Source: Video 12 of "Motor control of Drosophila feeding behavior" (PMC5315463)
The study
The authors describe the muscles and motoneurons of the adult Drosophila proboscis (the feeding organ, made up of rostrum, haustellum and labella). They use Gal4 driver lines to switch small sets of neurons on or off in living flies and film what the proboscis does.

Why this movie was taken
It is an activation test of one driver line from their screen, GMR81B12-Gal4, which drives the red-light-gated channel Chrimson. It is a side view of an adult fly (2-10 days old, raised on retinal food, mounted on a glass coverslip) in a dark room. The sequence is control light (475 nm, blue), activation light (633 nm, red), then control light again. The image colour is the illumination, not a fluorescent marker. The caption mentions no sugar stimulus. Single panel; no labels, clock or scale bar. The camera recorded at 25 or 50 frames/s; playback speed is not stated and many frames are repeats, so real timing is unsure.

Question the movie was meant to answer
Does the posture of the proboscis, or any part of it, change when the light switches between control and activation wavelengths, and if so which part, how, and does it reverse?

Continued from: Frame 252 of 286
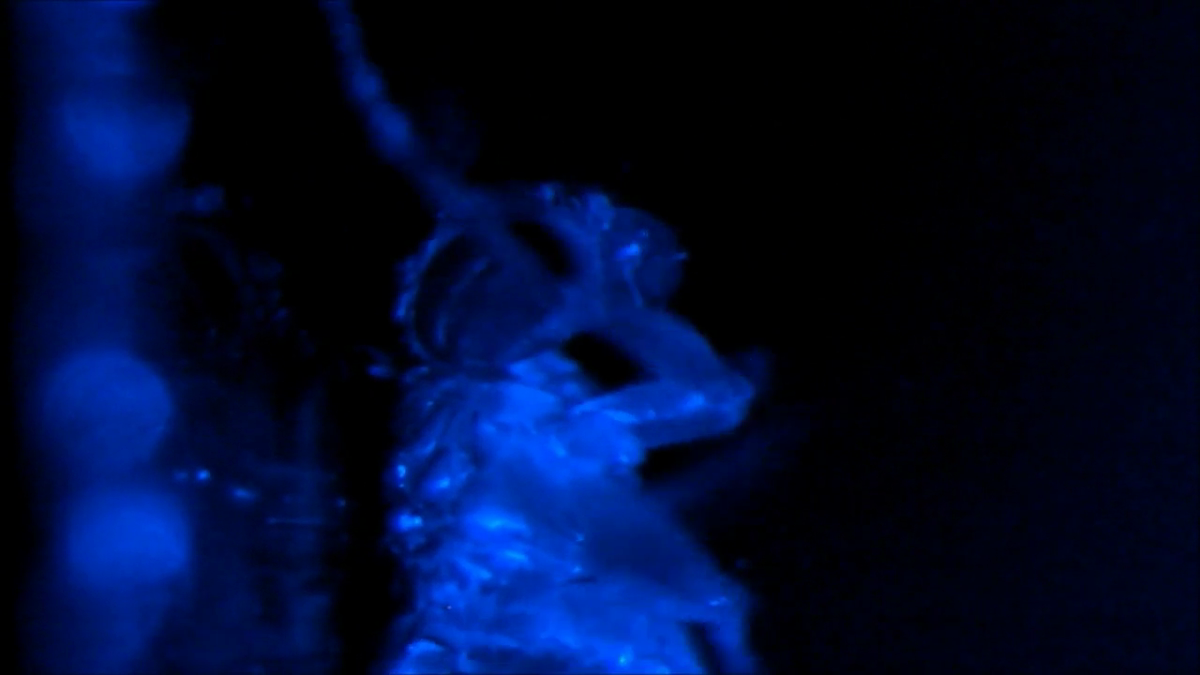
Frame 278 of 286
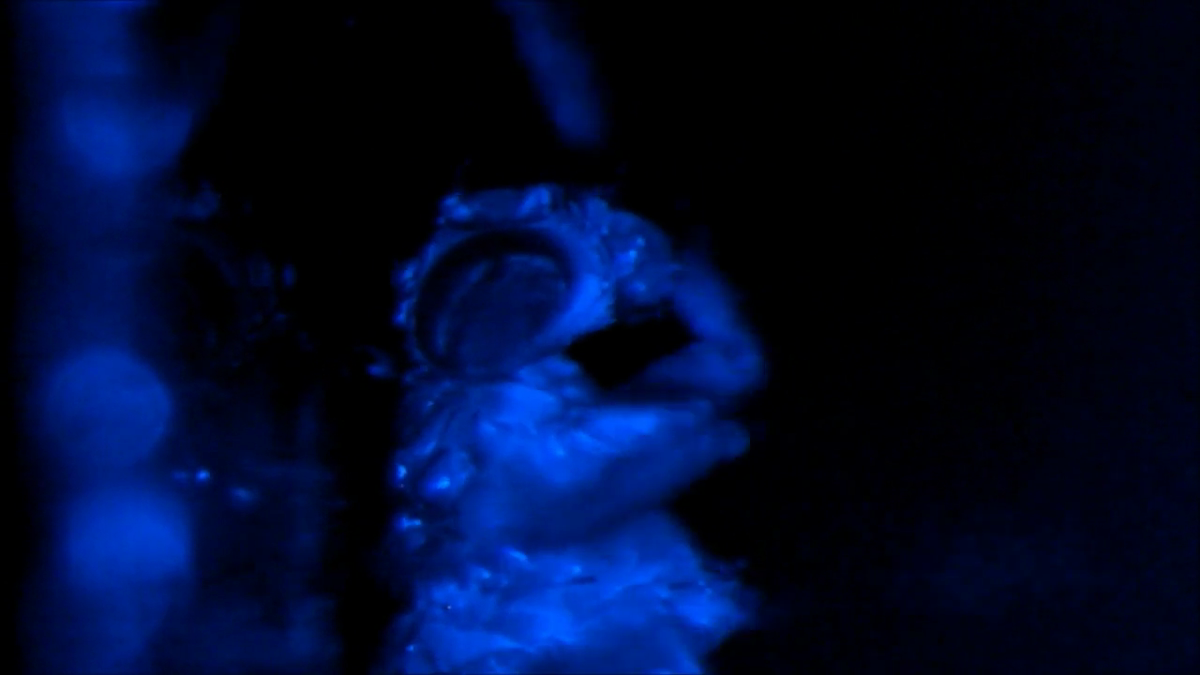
The fly keeps its labella folded in control light, as expected if the GMR81B12 neurons no longer drive the labellar extensor. When the near foreleg drops, the front of the head is fully exposed as the same compact, bristly mass, with clear space below it and no projecting stalk. The refolding therefore outlasts several leg strokes, making a chance nudge by the tarsus a poor explanation. In the last view a limb seems to continue from this mass, but it bends back toward the thorax, so it is probably the opposite foreleg overlapping the mass.

The near tibia rocks across the eye and face several times, then the leg falls quickly while the opposite one rises. Such left-right alternation fits head grooming, though struggling remains possible.

Together, the movie shows one reversible movement of the distal proboscis, most simply labellar extension on a flexed haustellum. GMR81B12 contains the labellar extensor motoneuron (PMC7316511), so direct drive is likely, but one cycle in one fly cannot exclude upstream cells.

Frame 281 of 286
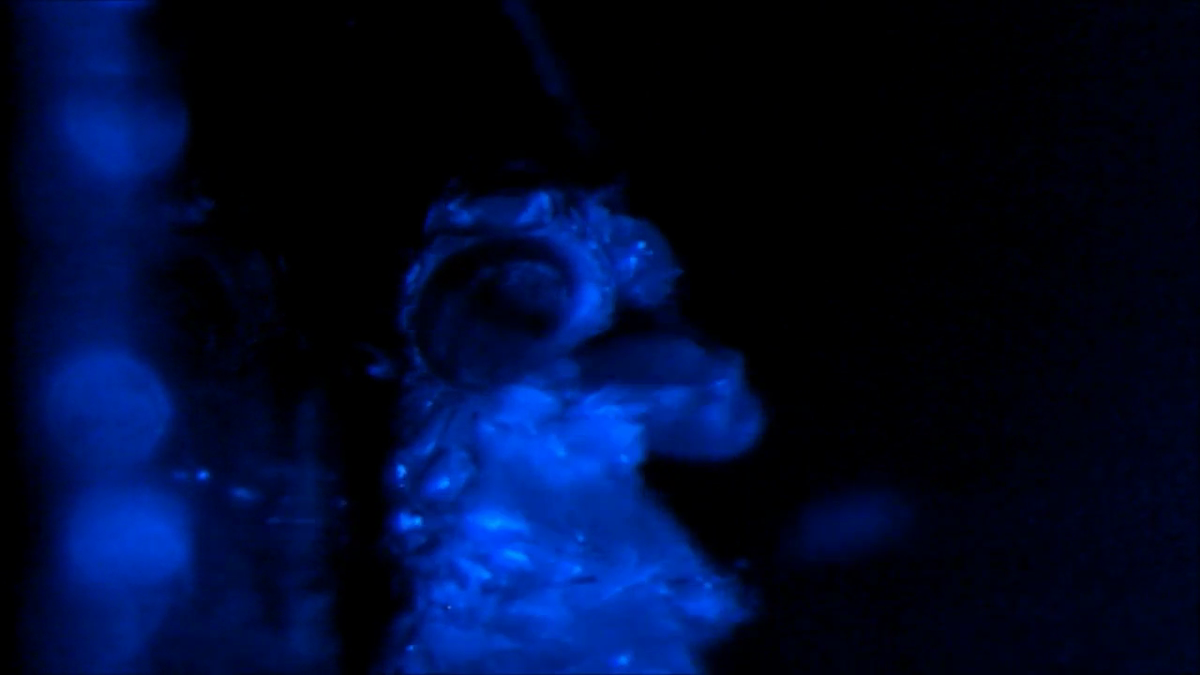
The GMR81B12 neurons still appear to be without effective drive in control light, because the labella stay folded. When the limb in front of the face drops away, it leaves the same compact, bristly mass, with no stalk and clear space below. The limb therefore separates from the proboscis, which confirms it as a leg, probably the opposite foreleg, and rules out a second extension here.

The blurred segment above the head remains and changes angle after that foreleg leaves. It may belong to another raised leg, though its base is not visible.

The near foreleg then lifts its knee while staying folded, and its blurred tibia begins to cross the lower eye. A defocused lower leg also swings out from the body. One foreleg rising as the other falls still fits alternating grooming, but movement of additional legs keeps struggling plausible. Leg motor circuits thus remain active while proboscis posture stays at baseline.

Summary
Proboscis posture depends on head muscles, each driven by a few motoneurons that taste input normally recruits in sequence. Red light should open Chrimson in GMR81B12 neurons and bypass taste. In control light (frames 92-159) the proboscis stays folded as the compact, bristly mass at the front of the head, labella tucked back against the haustellum (frames 131, 155). Red light is on at frame 160, with no response yet. The mass creases at frame 161 and by frame 163 its distal end has swung forward, leaving a short stalk with a lobed, hooked tip. This is most simply labellar extension on a still flexed haustellum. The fly holds it through frame 227 while its forelegs move independently, suggesting tonic muscle drive. The posture persists into control light (frames 228-231), so the change of illumination alone did not create its shape. It is half folded at frame 232, folded from frame 234 and stays so to the end. Leg movement, probably grooming or struggling, continues under both lights. Frame repeats and unknown playback speed prevent conversion to seconds.

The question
Yes: the posture changes with red light and reverses. The part that moves is the distal end, most simply the labella, which swing out away from the thorax. The short lobe beside the proboscis, probably a maxillary palp carried on the rostrum, does not move outward as the tip swings (frames 160-174). In this study's movie of GMR18B07, a line that includes the rostrum protractor motoneuron mn9 (PMC7316511), the palps swing out with the whole proboscis. GMR81B12 was found to label mn6, mn10 and sometimes mn1, and mn6 alone extends the labella (PMC7316511). The study's heat-activation movie of GMR81B12 shows the same lobe out at 29°C and folded at 22°C, so red light itself is not needed. I saw no full haustellum extension and no parting of the labellar lobes. A small haustellum contribution cannot be excluded, and side view could hide lobe opening. One cycle in one fly, without a shown genetic or retinal-free control, makes the link to Chrimson likely rather than proven.

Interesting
1. One late step of the feeding sequence appears without the earlier ones: the labella extend while the haustellum stays flexed and the palp stays put (frames 163, 174, 195). This suggests that labellar extension does not need prior rostrum or haustellum movement. I am confident that the distal part moves, and less so that the haustellum contributes nothing. Marking the labella and haustellum and tracking both joints under mn6-only activation would test it.

2. The posture outlasts the light switch. Unfolding is complete by the third distinct red-light image (160, 161, 163), whereas the tip is still out in the first three distinct control-light images (228, 230, 231). Channel closure, persistent firing, slow muscle relaxation or residual activation by control light could explain this. I am confident of the order, but not of the duration. Timestamped video with a dark period, plus motoneuron recordings, would test it.

3. The forelegs make repeated strokes over the head in both lights, sometimes with left and right legs moving separately, while the labella hold their posture. Leg and proboscis circuits may therefore run in parallel. The dissociation is fairly secure here, but grooming versus struggling is not. Joint tracking across many flies, including unstimulated and retinal-free controls, could compare leg rhythm with labellar angle.

